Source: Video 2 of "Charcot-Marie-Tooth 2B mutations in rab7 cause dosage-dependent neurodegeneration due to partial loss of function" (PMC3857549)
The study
The authors use Drosophila to test what loss of rab7, and expression of disease-associated Rab7 variants, do in sensory and motor neurons. Rab7 is a small GTPase involved in endosome maturation.

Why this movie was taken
It is one of ten live recordings (five Rab7 versions, each in the eye and in photoreceptor terminals) made to compare how the versions behave on endosomal compartments. This one shows photoreceptor terminals expressing Venus-tagged Rab7-Q67L (green), the GTP-locked "constitutively active" reference version, not a disease mutation, with spin-RFP (red), a lysosomal marker; overlap looks yellow. The methods describe intact pupal eye-brain complexes (20–30% of pupal development) cultured in agarose and imaged in 3D by confocal, one time point every 30 s, 0.096 µm pixels. Single panel, no printed clock or scale bar; the real time per movie frame is not confirmed. A white arrow is drawn on the first frame; its target is not explained for this movie (in the related figure, arrows mark individual Rab7-positive compartments).

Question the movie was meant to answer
Where are Rab7-Q67L and spin-RFP in photoreceptor terminals, and do the labelled compartments change in position, number or colour over time?

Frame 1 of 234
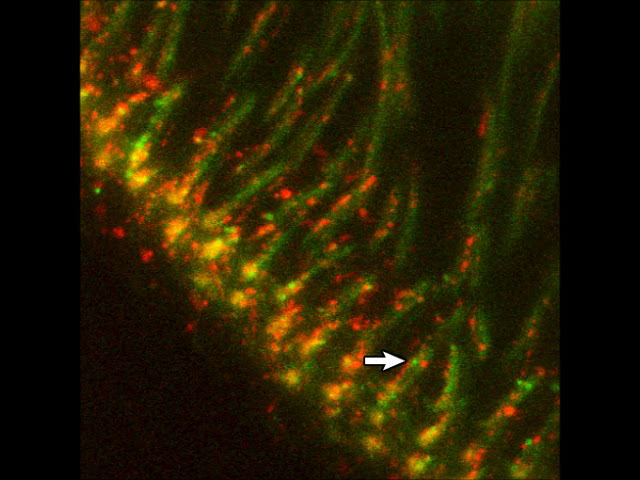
Photoreceptor axons grow from the eye into the pupal brain and end here in a curved row of terminals, which at this age are still maturing growth cones. Their endosomes mature as Rab7, switched on by GTP, binds the membrane and recruits the tethers and motor adaptors that deliver cargo to lysosomes and move the organelles along microtubules. Rab7 normally leaves the membrane after hydrolysing its GTP, but Q67L is locked in the GTP form and should stay on. The movie asks whether compartments carrying it stay in place, move, or gain or lose the lysosomal protein Spinster.

At the start, the two markers are segregated unevenly along the axon. The terminals hold the largest accumulations, and there Rab7-Q67L and Spin-RFP overlap heavily, as expected for late endosomes and lysosomes, though crowded neighbouring organelles could also blend at this resolution. Along the shafts, many puncta are dominated by Spin-RFP, while Rab7-Q67L is mostly faint and continuous, probably a cytosolic pool or vesicles too small to resolve. A few compact Rab7-rich puncta carry little Spin-RFP, including one near the arrow tip; these may be less mature endosomes. So even GTP-locked Rab7 does not mark every Spinster compartment equally. One frame cannot show which of them are moving.

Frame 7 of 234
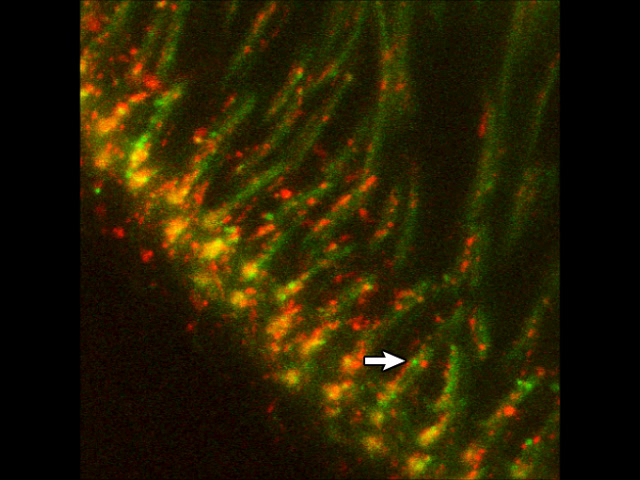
The photoreceptor endosomes and lysosomes show no visible change here. Every terminal accumulation, Spin-RFP-dominated punctum along the shafts and compact Rab7-Q67L punctum, including the one near the arrow tip, keeps its place, shape and balance of the two markers.

This is not yet evidence that GTP-locked Rab7 holds compartments still. Small axonal endosomes and lysosomes usually jitter or shift within the 30 s between time points, and here not even the smallest or faintest ones move. The movie is probably holding its opening time point while the arrow is displayed, in which case little or no biological time has passed. Whether these compartments are docked, moving along microtubules, or exchanging Rab7 and Spinster therefore remains open, and the unchanged overlap in the terminals cannot yet separate true shared membranes from crowded neighbours.

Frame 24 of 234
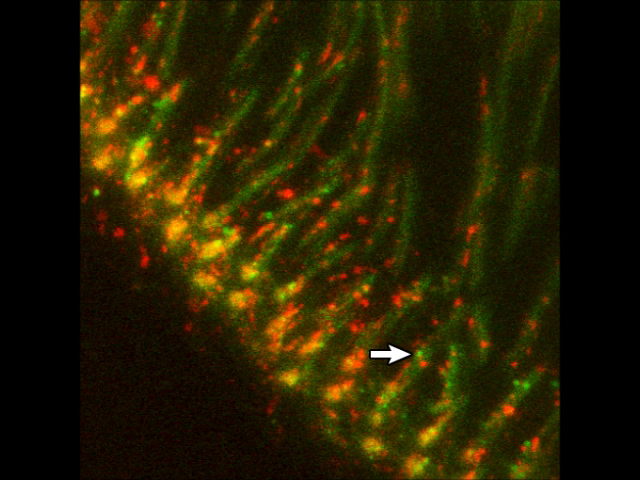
The axons' small endosomes and lysosomes are now moving, while the terminals' large compartments stay put, so the earlier stillness was most likely a held opening image. The compact Rab7-Q67L punctum near the arrow tip has shifted a short way up its shaft, away from the terminal row, past a Spin-RFP punctum that kept its place. That rules out simple tissue drift, and the arrow moved with it, so this is probably the compartment it marks. GTP-locked Rab7 therefore does not immobilise its compartment. The direction is toward the cell body; in other cells, Rab7-GTP recruits dynein through effectors such as RILP, a plausible driver here.

Spin-RFP puncta have also rearranged along many shafts, with elongated streaks replaced by separate spots, which could reflect transport, fission or focus changes. The terminals' mixed accumulations keep their overlap, consistent with a docked, mature pool, while several other Rab7-rich puncta also stay in place.

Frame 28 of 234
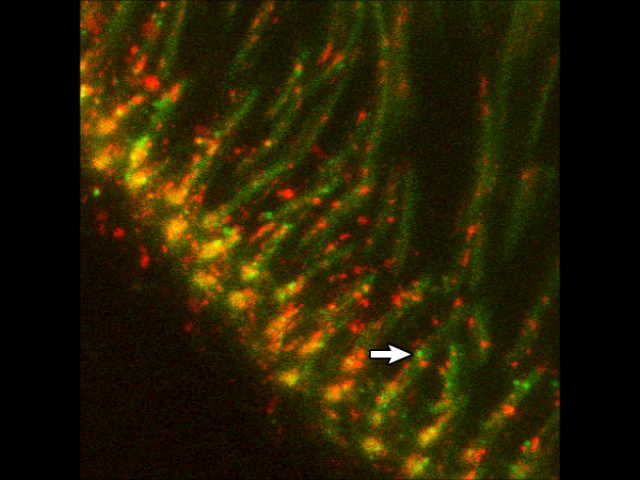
The photoreceptor endosomes and lysosomes do not visibly change over this interval. The arrowed Rab7-Q67L compartment, its Spin-RFP neighbour and the mixed accumulations in the terminals all keep their positions and marker balance, and so do the smallest puncta along the shafts.

Because compartments that had just moved or rearranged now all stop together, the movie is probably repeating a single recorded time point rather than showing organelles that docked or lost their motors. The stillness therefore says nothing about whether GTP-locked Rab7 prolongs pauses. It also means the arrowed compartment's earlier shift toward the cell body may span only one or a few 30-s intervals. Its displacement remains informative, but neither its speed nor whether it ran steadily or in short bursts can be read from the number of movie frames.

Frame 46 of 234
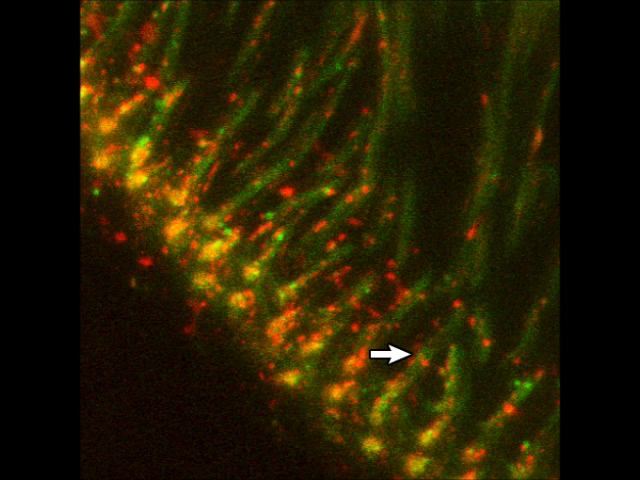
The photoreceptors keep two endolysosomal populations that behave differently: a mobile one in the axon shafts and a stable one in the terminals. Spin-RFP puncta have rearranged along many shafts, and an elongated one now lies in an outlying axon where none was evident. Microtubule transport is the likely cause, although focus shifts could add or remove puncta. The large mixed accumulations in the terminals keep their places and overlap, which supports a retained pool there.

The arrowed compartment is no longer recognisable: its compact Rab7-Q67L spot has gone and only diffuse Rab7 signal remains in that stretch of shaft, while its Spin-RFP neighbour is still there. It may have moved on, dispersed or left focus, so its earlier shift toward the cell body cannot be followed further.

Several other Rab7-rich puncta stay put without becoming visibly richer in Spin-RFP, so GTP-locked Rab7 does not force quick conversion into Spinster-rich compartments. On one mid-row shaft, a Spin-RFP punctum now abuts a stationary Rab7-rich one. They still look like neighbours with a small blended zone, so this could be tethering or chance crowding, not demonstrated fusion.

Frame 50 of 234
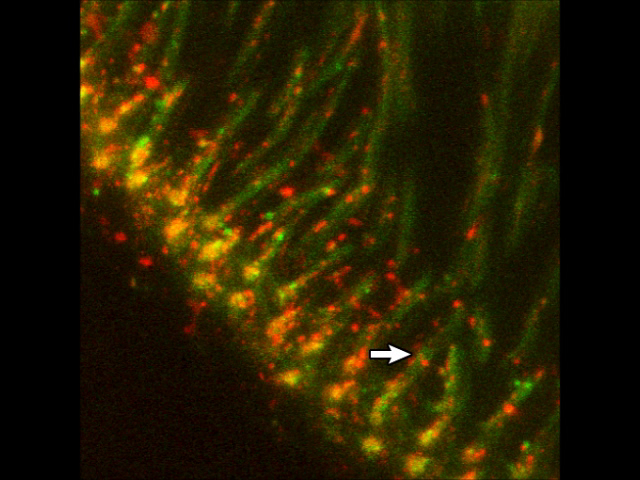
The photoreceptors' endosomes and lysosomes show no visible change over this interval. The mobile Spin-RFP puncta in the shafts are as still as the large terminal accumulations, so this is probably the same recorded time point held again rather than a shared pause in transport. The Spin-RFP punctum abutting a Rab7-Q67L-rich one on the mid-row shaft therefore cannot yet be called a lasting contact, and the arrowed compartment's absence gains no further meaning.

The held view does show that the terminals' overlap is not uniform. In one terminal, a Spin-RFP-rich arc curves beside a core carrying both markers. This could be several late endosomes and lysosomes packed together, or one large organelle with unevenly distributed markers. Clustering would fit the retained terminal pool, but it also means that overlap there may overstate how much Rab7-Q67L and Spinster share the same membrane.

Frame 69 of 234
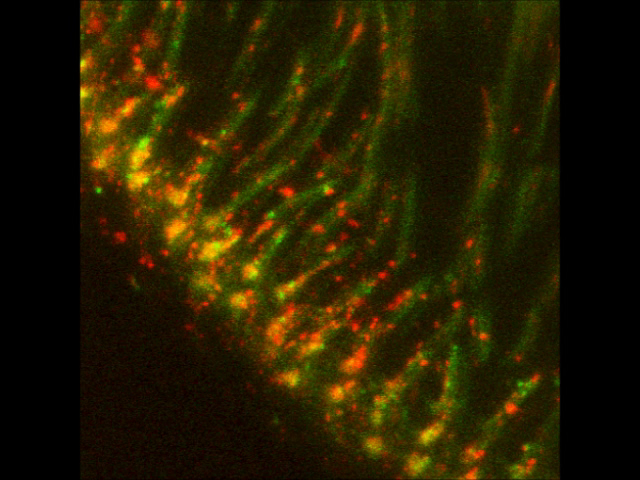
The terminals keep their large mixed compartments in place while smaller Spinster-bearing organelles reorganise around them. In the terminal where a Spin-RFP-rich arc curved beside a mixed core, the arc has given way to a compact Spin-RFP spot next to that core. This favours several closely packed organelles over one large organelle with patchy membrane, although a focus shift could also change the shape.

On the mid-row shaft, the Rab7-Q67L-rich punctum and its Spin-RFP neighbour are still side by side and unmerged, although other Spin-RFP puncta have rearranged. A contact that outlasts this makes tethering more plausible than chance crowding. The active form of Rab7 need not be the direct cause: the yeast homologue recruits the HOPS tether, but in animals Arl8 appears to place HOPS on lysosomes [PMC6176412]. The pair also shows no full mixing of the two markers so far.

In the outlying axons, Spin-RFP signal now appears as streaks or separate spots where single puncta lay, consistent with transport, but direction cannot be assigned across this gap. Several other Rab7-rich puncta remain stationary with little Spin-RFP.

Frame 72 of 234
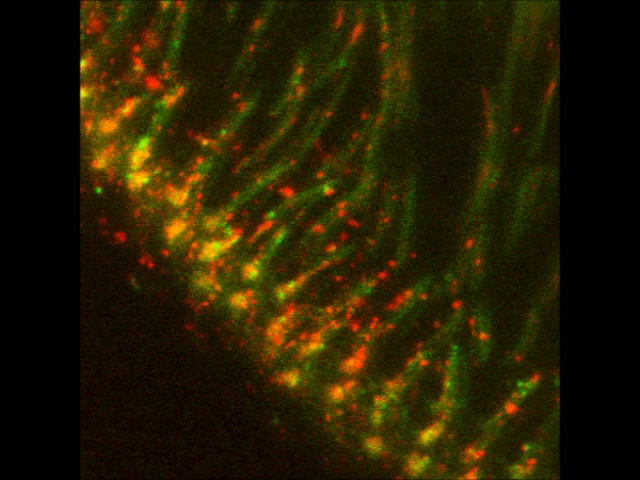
The photoreceptors' endosomes and lysosomes do not visibly change over this interval. Even the small Spin-RFP puncta in the shafts, which rearranged before, hold their positions together with the terminal accumulations, so this is most likely one recorded time point held again rather than a pause in transport. The paired Rab7-Q67L and Spin-RFP puncta on the mid-row shaft therefore gain no further contact time, and tethering is no better supported than before.

The held view does show that the terminals' mixed accumulations are unevenly composed. In one terminal a compact Rab7-Q67L-rich patch caps the side facing the axon shaft, and in another a Rab7-rich spot lies within a mixed mass. These are probably separate late endosomes packed against Spinster-bearing lysosomes, though Rab7-rich domains on a shared membrane would look the same at this resolution.

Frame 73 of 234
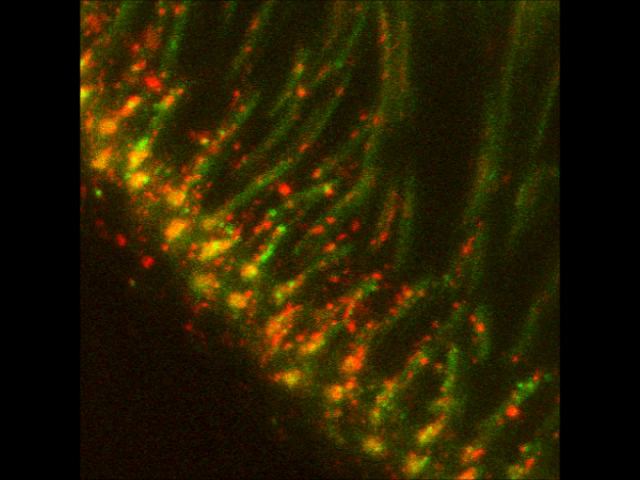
The shafts' small endosomes and Spinster-bearing organelles rearrange in a single movie frame, while the terminals' large mixed compartments barely shift. After the held view, this abrupt change is probably one acquisition step, nominally 30 s, so the shaft pool reorganises quickly while the terminal pool stays put.

On the shaft leading into one mid-row terminal, Rab7-Q67L now marks a compact spot toward the cell body and a bright elongated structure nearer the terminal, where a single main punctum lay between those positions. It could have divided or extended a tubule, or a second endosome could have arrived or come into focus; one step cannot distinguish these. Spin-RFP beside them remains mostly separate, so there is no sign of conversion.

Spin-RFP streaks have vanished from two outlying axons and others have broken into spots, consistent with rapid transport or focus change. The Rab7–Spinster pair on the neighbouring shaft persists unmerged, which modestly strengthens the case for tethering.

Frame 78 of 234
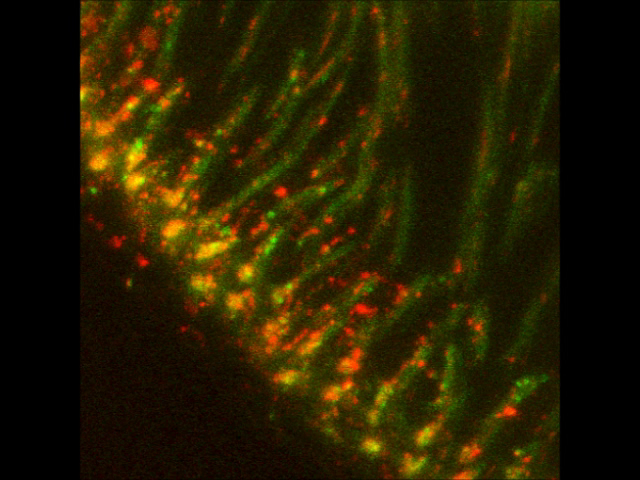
After a short hold, the shaft organelles jump again in what is probably one acquisition step, and two Rab7-Q67L compartments now read differently. On the shaft leading into the mid-row terminal, the cell-body-side spot and the elongated structure have been replaced by one shorter Rab7-rich body lying between them. That fits a compartment that stretched and recoiled, or two that met, better than a lasting division, though a focus change could also hide one part.

On the neighbouring shaft, the Rab7-rich punctum remains, but the Spin-RFP punctum no longer abuts it. A Spin-RFP signal now lies farther toward the cell body, but I cannot show that it is the same organelle. My earlier leaning toward tethering is therefore weakened: the contact was apparently reversible and ended without visible marker mixing.

Spin-RFP streaks have reappeared in outlying axons, consistent with transport. The terminals' mixed accumulations hold their places while their Spin-RFP parts rearrange locally, so this retained pool is not internally frozen.

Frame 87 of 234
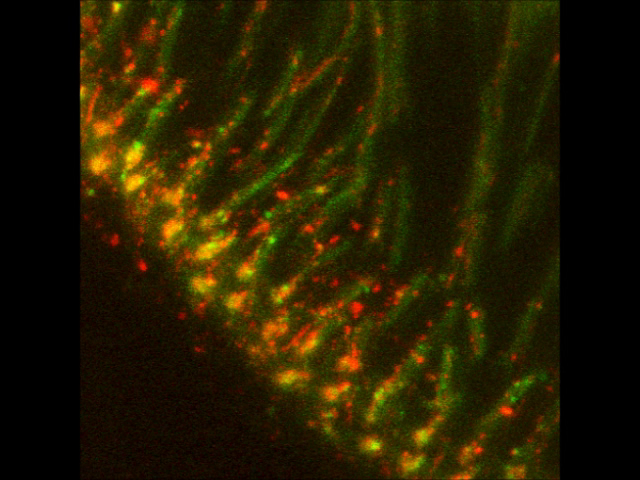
The terminal-proximal axon continues to remodel its Rab7-Q67L endosomes. The view changes in two jumps, probably two acquisition steps. On the shaft leading into the mid-row terminal, the Rab7-rich body first lengthens and brightens, then is replaced by one compact spot at its cell-body end. This repeated change weighs further against a lasting division. It fits a compartment that tubulates and recoils, perhaps pulled by opposing microtubule motors, or a cluster whose members come and go. Focus shifts could contribute to the brightness change.

On the neighbouring shaft, the Rab7-rich punctum that had lost its Spin-RFP partner stays in place and Spinster-poor for one step, then reads as fully mixed. Spinster is therefore back at this endosome, by renewed docking, fusion or an organelle passing over it. Another compact Rab7-rich punctum, nearer the large mixed terminal, stays put and Spinster-poor throughout, so GTP-locked Rab7 alone dictates neither motility nor Spinster content. In the outlying axons, Spin-RFP continues to come and go. The terminals retain their mixed accumulations, with only local rearrangement.

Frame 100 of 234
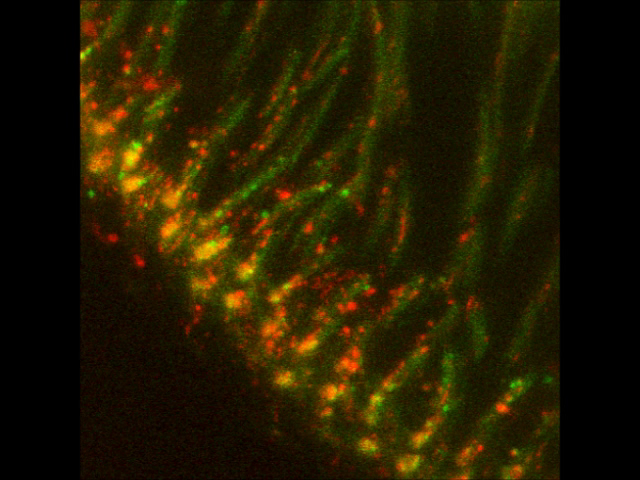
The axons exchange their Rab7-Q67L endosomes locally while reshaping their Spinster-bearing organelles, over what look like three acquisition steps. On the shaft leading into the mid-row terminal, the compact Rab7-rich spot disappears at the first step and leaves only diffuse signal, so the body that kept changing shape has moved away, dispersed or left focus. In the same step, another Rab7-rich spot appears farther toward the cell bodies, where shafts converge, and then stays put. They cannot be linked as one organelle.

The Rab7-rich spot that has sat at the shaft-facing edge of a large mixed terminal since the start, and had just faded, becomes distinct again and shifts slightly outward over successive steps. Because it only regains roughly its original place, it is probably a resident endosome jostling at the edge of the retained pool rather than one departing.

On the neighbouring shaft, the punctum that had read as mixed is Rab7-rich again at the first step, so its overlap with Spinster was brief; it then fades and reappears. Farther along the row, Spin-RFP extends as a long thin streak, then breaks into spots, suggesting a lysosomal tubule fragmenting or organelles in file dispersing.

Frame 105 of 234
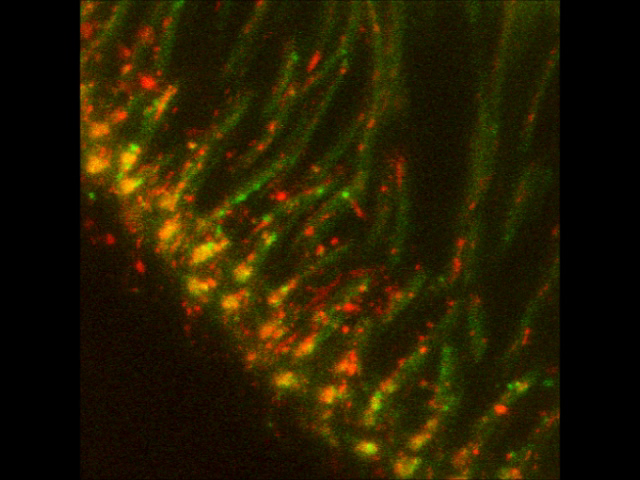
The longer shaft's Rab7-Q67L signal concentrates into bright elongated bodies in one jump, probably a single acquisition step after another held view. Fainter Rab7 spots already lay along that stretch, so this could be an endosome stretching along its track or several gathering in file. Little Spin-RFP overlaps them, so they look like a Spinster-poor endosomal pool. On the shaft leading into a mid-row terminal, a Rab7-rich body reappears, partly blended with Spin-RFP, which looks like local encounter rather than demonstrated conversion.

The Spinster-bearing organelles reshape in the same step, while the terminals' large mixed compartments keep their places. Mid-field, a dotted row of Spin-RFP has become a long thin streak. Streaks and spots therefore interconvert, so last note's fragmentation was at least not lasting. The organelles may extend and retract as tubules or move in file, although movement during a scan could also draw spots into streaks. In an outlying axon, one Spin-RFP streak is gone and another lies farther toward the cell body; retrograde transport is possible, but identity is unproven. The Rab7-rich spot where shafts converge stays put.

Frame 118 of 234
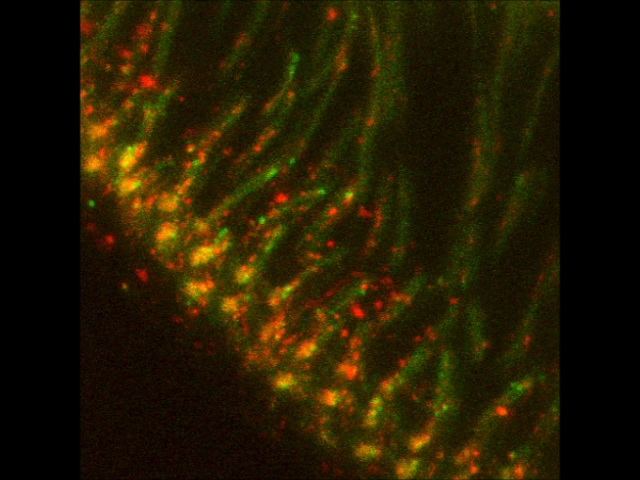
The shaft endosomes keep moving, over what look like three acquisition steps, and one stationary Rab7-Q67L compartment now shows a mixed signal. On the shaft leading to the convergence point, a Spin-RFP body appears farther toward the cell bodies at each step, with shrinking displacements, so this is probably one lysosome moving retrogradely. The Rab7-rich spot ahead of it stays put but gains Spin-RFP over the last two steps. This is the clearest candidate so far for Spinster reaching a Rab7-Q67L endosome, through docking, fusion or just unresolved overlap with another organelle.

On the mid-row shaft, the partly blended body becomes a long, nearly pure Rab7 structure, then fades into diffuse signal, which supports my earlier reading of a passing encounter rather than conversion. On a longer shaft, Rab7-rich signal shifts toward the cell body in the last step, suggesting dynein-driven transport, though identity across that jump is uncertain. The thin Spin-RFP streak breaks up and then partly re-forms, while the terminals hold their mixed compartments.

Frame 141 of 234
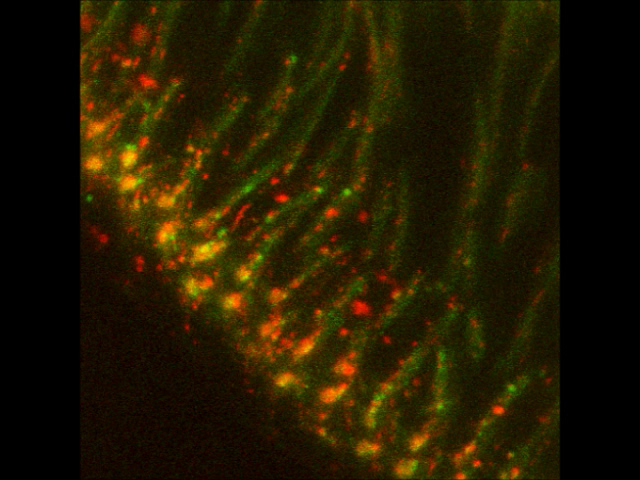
The convergence-point compartment returns to being Rab7-Q67L-rich and Spinster-poor over about five probable acquisition steps. Its mixed signal fades early and stays away, while the Spin-RFP body that had approached settles just short of it. This weakens my candidate for Spinster delivery: brief docking or unresolved overlap fits better than lasting fusion, though small transfers could be missed.

Rab7-Q67L organelles travel both ways. On the longer shaft, Rab7-rich signal shifts toward the terminal over two steps, lingers among Spin-RFP spots, then appears mid-shaft again, so the earlier move toward the cell body was not a committed run. Near a mid-row terminal, a Rab7-rich spot advances toward the cell body, slowly and then with a larger jump, before disappearing. GTP-locked Rab7 thus probably permits both kinesin- and dynein-driven transport, although identities remain inferred.

Spin-RFP streaks come and go within a step, whereas the Rab7-rich spot beside the large mixed terminal stays there, further evidence against departure.

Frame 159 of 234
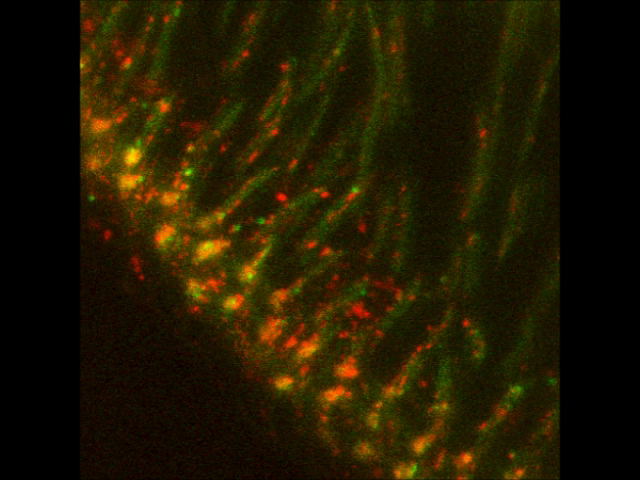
The axons bring several Rab7-Q67L endosomes against Spinster-bearing lysosomes, over about four probable acquisition steps. At the convergence point, the Rab7-rich compartment looks mixed for two time points, then Rab7-rich with a Spin-RFP streak abutting its terminal-facing side. The long-fixed Rab7-rich punctum nearer the large mixed terminal also looks mixed briefly, then clears. Reversible contact fits both better than lasting conversion. The punctum at the end of the mid-row shaft differs: a Spin-RFP spot comes against it, and a step later only Spin-RFP remains there. Rapid conversion could do this, but so could the endosome moving away or being overlain.

On the longer shaft, the elongated Rab7-rich signal fades, while farther toward the cell body a Rab7-rich spot and a Spin-RFP punctum settle side by side.

In the last step, the Rab7-rich spot beside the large mixed terminal shifts slightly up the axon side, clear of its edge. That could be departure after a long dwell. Other terminals dim or lose Rab7-rich detail in the same step, more likely through a focus change than fusion.

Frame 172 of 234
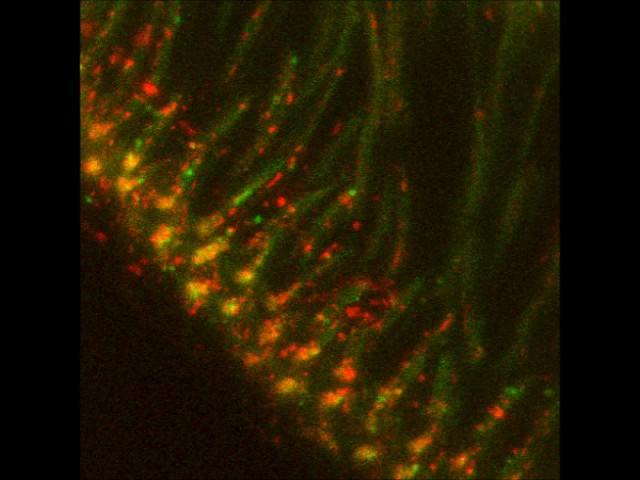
The photoreceptors refill one shaft with Rab7-Q67L, over three probable acquisition steps, without converting its Spinster-bearing organelles. On the longer shaft, Rab7 signal first strengthens toward the cell-body end, then concentrates nearer the terminal, and finally forms a bright streak mid-shaft. That order suggests a tubular endosome or several small ones moving in toward the terminal, so last note's fading did not mean permanent loss, although focus may contribute. A Spin-RFP streak appears near its cell-body end but stays distinct, as lysosomes sharing a microtubule track would. Beyond it, the side-by-side pair holds together, its Rab7 part now faint.

At the convergence point, the Rab7-rich compartment holds its place while the adjoining Spin-RFP streak breaks up and a compact body ends beside it, again favouring repeated contact over conversion. The Rab7-rich spot that seemed to leave the large mixed terminal dims and ends back near its edge, looking more mixed, so departure is not supported. The terminals that had dimmed brighten again at the first step, as a brief focus shift would produce. The long-fixed punctum stays Spinster-poor, and most terminals keep their mixed pools.

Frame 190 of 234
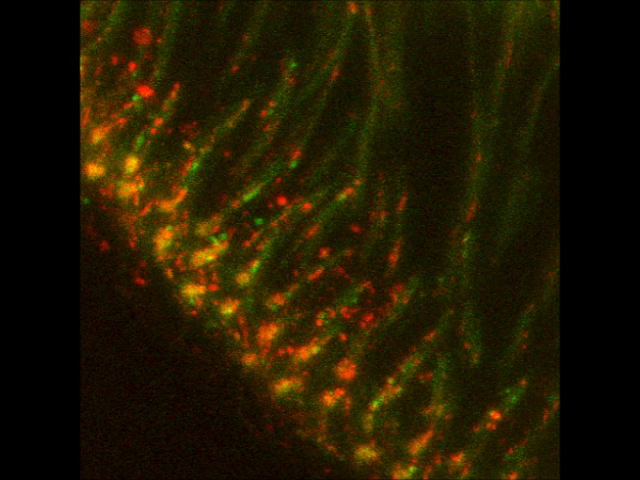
The terminals keep their mixed pool while Rab7-Q67L endosomes at its edge reorganise, over about four probable acquisition steps. Beside the large mixed terminal, Rab7-rich signal re-emerges at the axon-facing side, first as a short elongated body, then as two adjoining spots. A tubule dividing would look like this, but so would clustered endosomes separating. Nothing moves off up the axon, so a persistent, remodelling edge population fits better than departure.

On the longer shaft, the Rab7-rich streak shortens to a compact body, dims and elongates again, holding its mid-shaft position. Farther toward the cell body, the faint Rab7 partner of the Spin-RFP punctum brightens, still abutting it. If these are the same two organelles, they have stayed side by side without merging for about ten steps, nominally 5 min, which makes tethering more likely here than chance crowding.

At the convergence point, the Rab7-rich spot becomes an elongated mixed structure and ends mostly Spinster-rich. Earlier mixing there reversed, so this is probably renewed contact or overlap, though fusion or loss of the Rab7 body from focus remains possible. The fixed punctum nearby stays Spinster-poor, again showing that active Rab7 alone does not cause conversion.

